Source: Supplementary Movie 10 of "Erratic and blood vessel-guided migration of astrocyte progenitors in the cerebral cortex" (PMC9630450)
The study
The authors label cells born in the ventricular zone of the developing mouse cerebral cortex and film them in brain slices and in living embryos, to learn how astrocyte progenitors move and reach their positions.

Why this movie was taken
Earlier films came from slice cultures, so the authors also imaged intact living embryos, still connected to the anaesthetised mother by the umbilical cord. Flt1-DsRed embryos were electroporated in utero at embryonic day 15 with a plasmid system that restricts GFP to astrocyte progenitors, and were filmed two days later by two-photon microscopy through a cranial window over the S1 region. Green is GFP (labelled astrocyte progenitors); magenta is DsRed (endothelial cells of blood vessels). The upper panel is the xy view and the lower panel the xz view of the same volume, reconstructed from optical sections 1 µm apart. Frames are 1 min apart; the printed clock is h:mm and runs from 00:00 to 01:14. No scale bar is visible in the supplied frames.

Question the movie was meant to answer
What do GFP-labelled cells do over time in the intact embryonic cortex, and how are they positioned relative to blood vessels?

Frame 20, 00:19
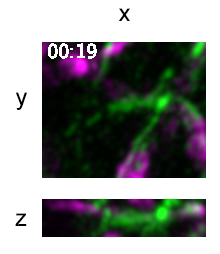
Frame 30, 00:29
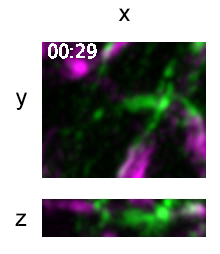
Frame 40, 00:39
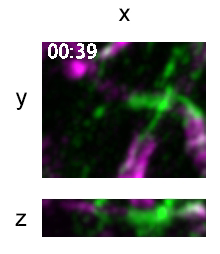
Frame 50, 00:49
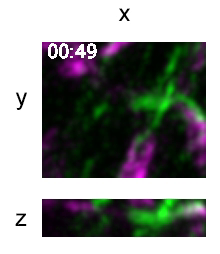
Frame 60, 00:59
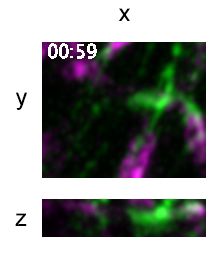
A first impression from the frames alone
A readily moving progenitor stops at a fibre and vessel junction and stays there. Seen: the soma makes two steps by about frame 28, then its front remains at the crossing to frame 75 with only a small further rear advance. DsRed from the thin vessel reaches the same place. Inference: the junction could act as an adhesive stop, a physical obstacle or a decision point where guidance switches. A chance pause in bout-like movement is also possible. A stop that coincides with a vessel junction would suggest that vessel geometry helps set where progenitors pause or settle.

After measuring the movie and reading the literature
Moving astrocyte precursor parks beside a vessel junction
In a living mouse embryo one labelled brain cell crawled about 20 micrometres in half an hour to a thin blood vessel and then stayed beside a vessel fork until filming ended, but one such stop cannot show that the fork caused it, and two cells in brain slices passed most forks without slowing.

The tests that a junction stop needs could not be run: pause positions against branch distance in many cells, resolved 3D contact, ownership of the GFP already at the crossing, and longer filming. What follows rests on one cell, one stop.

In this living E17 embryo a labelled progenitor crosses about 20 um of cortex and then halts. I tracked its rear edge and its GFP above the pre-arrival background. It creeps, runs at about 80 um/h between 5 and 12 min, slows to about 36 and then 19 um/h by 28 min, and is almost still afterwards: the rear gains only about 3 um. Reference structures move by about 2 px or less. The micrometre scale is my estimate from Supplementary Fig. 6a. The arriving cell's excess GFP about halves after 21 min, more than field dimming, so a partial exit from the volume is not excluded.

The reader's landmark is wrong. The "front" at the crossing is a bright GFP node present from the first frame, with a dim arm pointing at the approaching cell. The soma rises about 11 display rows in depth and merges with this arm at 16-20 min; its centre parks about 8 um short of the node. Whether the arm is the cell's own process or another's cannot be told.

The vessel part is largely right: averaged DsRed shows a thin vessel meeting others at the crossing, at nearly the same depth.

Does the fork cause the halt? Controls are mixed and few. In slice Movie 4 the cell is slow for an hour with its tip at the first branch, then passes two more at 21-24 px per half hour, halts between the third and a distal fork, and divides about two hours later. In slice Movie 5 a cell dwells from about 1:30 to 5:00 on an unbranched shaft, then passes a branch quickly. So 3 of 4 passages, in two cells, show no slowing. In vivo, Movie 8 cells stay parked for hours, one near a confluence, and the Movie 9 cell waits, moves and waits again. Forks are not obligatory stops; a weaker effect is open.

The paper reports the approach and attachment, and says the cell migrated along the vessel, but its figure ends at 0:30. The later standstill is undescribed in what I read. Its slice speed analysis used only frames above 10 um/h.

The nearest result I opened is a review describing glioma cells that pause, with divisions near vascular branch points; neuroblasts also pause on vessels. I read this as an ordinary pause (about 60%), with a junction stop possible but untested (about 18%). Pauses could be counted against branch distance in the authors' roughly 4-h recordings.

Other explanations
1. Junction acts as adhesive or decision stop (about 18%). For: meeting point of vessels, soma adjacent in depth; Movie 4 slow start at a branch and late halt between forks. Against: 3 of 4 slice passages without slowing; one event here.
2. Stop set by the pre-existing GFP arm and node, either another labelled cell or fibre, or the cell's own leading process already anchored (about 12%). For: present from frame 1; soma rises into the arm and merges. Against: ownership cannot be resolved; dark gap at 0-10 min.
3. Pre-mitotic stop (about 5%). For: the halted Movie 4 cell divides about 2 h later; glioma parallel. Against: no rounding or division seen by 74 min; clip too short.
4. Cell partly leaves the volume or blends with static signal (about 5%). For: excess GFP about halves after 21 min. Against: arm region stays at 1935-2175 late against 1102-1549 before arrival, and the rear edge is tracked directly.

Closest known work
Nearest opened: PMC7763100 (passage), a review stating that glioma cells move towards vessels in a saltatory way with periods of immobility, and divide near vascular branch points. Same: halts near vessel forks. Differs: tumour cells, with mitosis.
PMC9630450 (source, passages opened): same cell; reports approach, attachment and migration on the vessel; not the halt or a junction role.
PMC8583928 (passages): neuroblasts move along vessels with migratory and stationary phases. Same: pauses on vessels. Differs: cell type; no junction effect in the passages read.
PMC5713311 (opened): only a reference to Farin 2006 (Glia), which was not opened.
PMC12563554 (abstract only): vessel-guided neuronal migration depends on blood flow.
Left as new: one in vivo astrocyte-progenitor halt of about 45 min beside a vessel fork, undescribed in the source passages read.

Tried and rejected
Rigid drift as cause of the stop: node and left vessel stay within about 2 px. GFP bleed into DsRed: rejected. Front-edge tracking: rejected because the node is present throughout. Red-peak depth at the soma's later x positions picked up a superficial vessel (row 4), so it gave no valid soma-vessel gap. Green arc growth as the cell continuing along the right vessel: rejected as evidence because DsRed there brightens in parallel. Automated tracking failed in Movie 5 (wrong cell; replaced by the authors' arrow tip) and in Movie 9 (locked on to the border, twice; by eye only). My first draft called the Movie 4 speed near-constant; the steps are 6, 6, 16, 16, 16, 24, 24, 21, 21, 18 px, so that was withdrawn. Eight searches returned no title or opening describing vessel-junction stopping by astrocyte progenitors; this is a limited search.

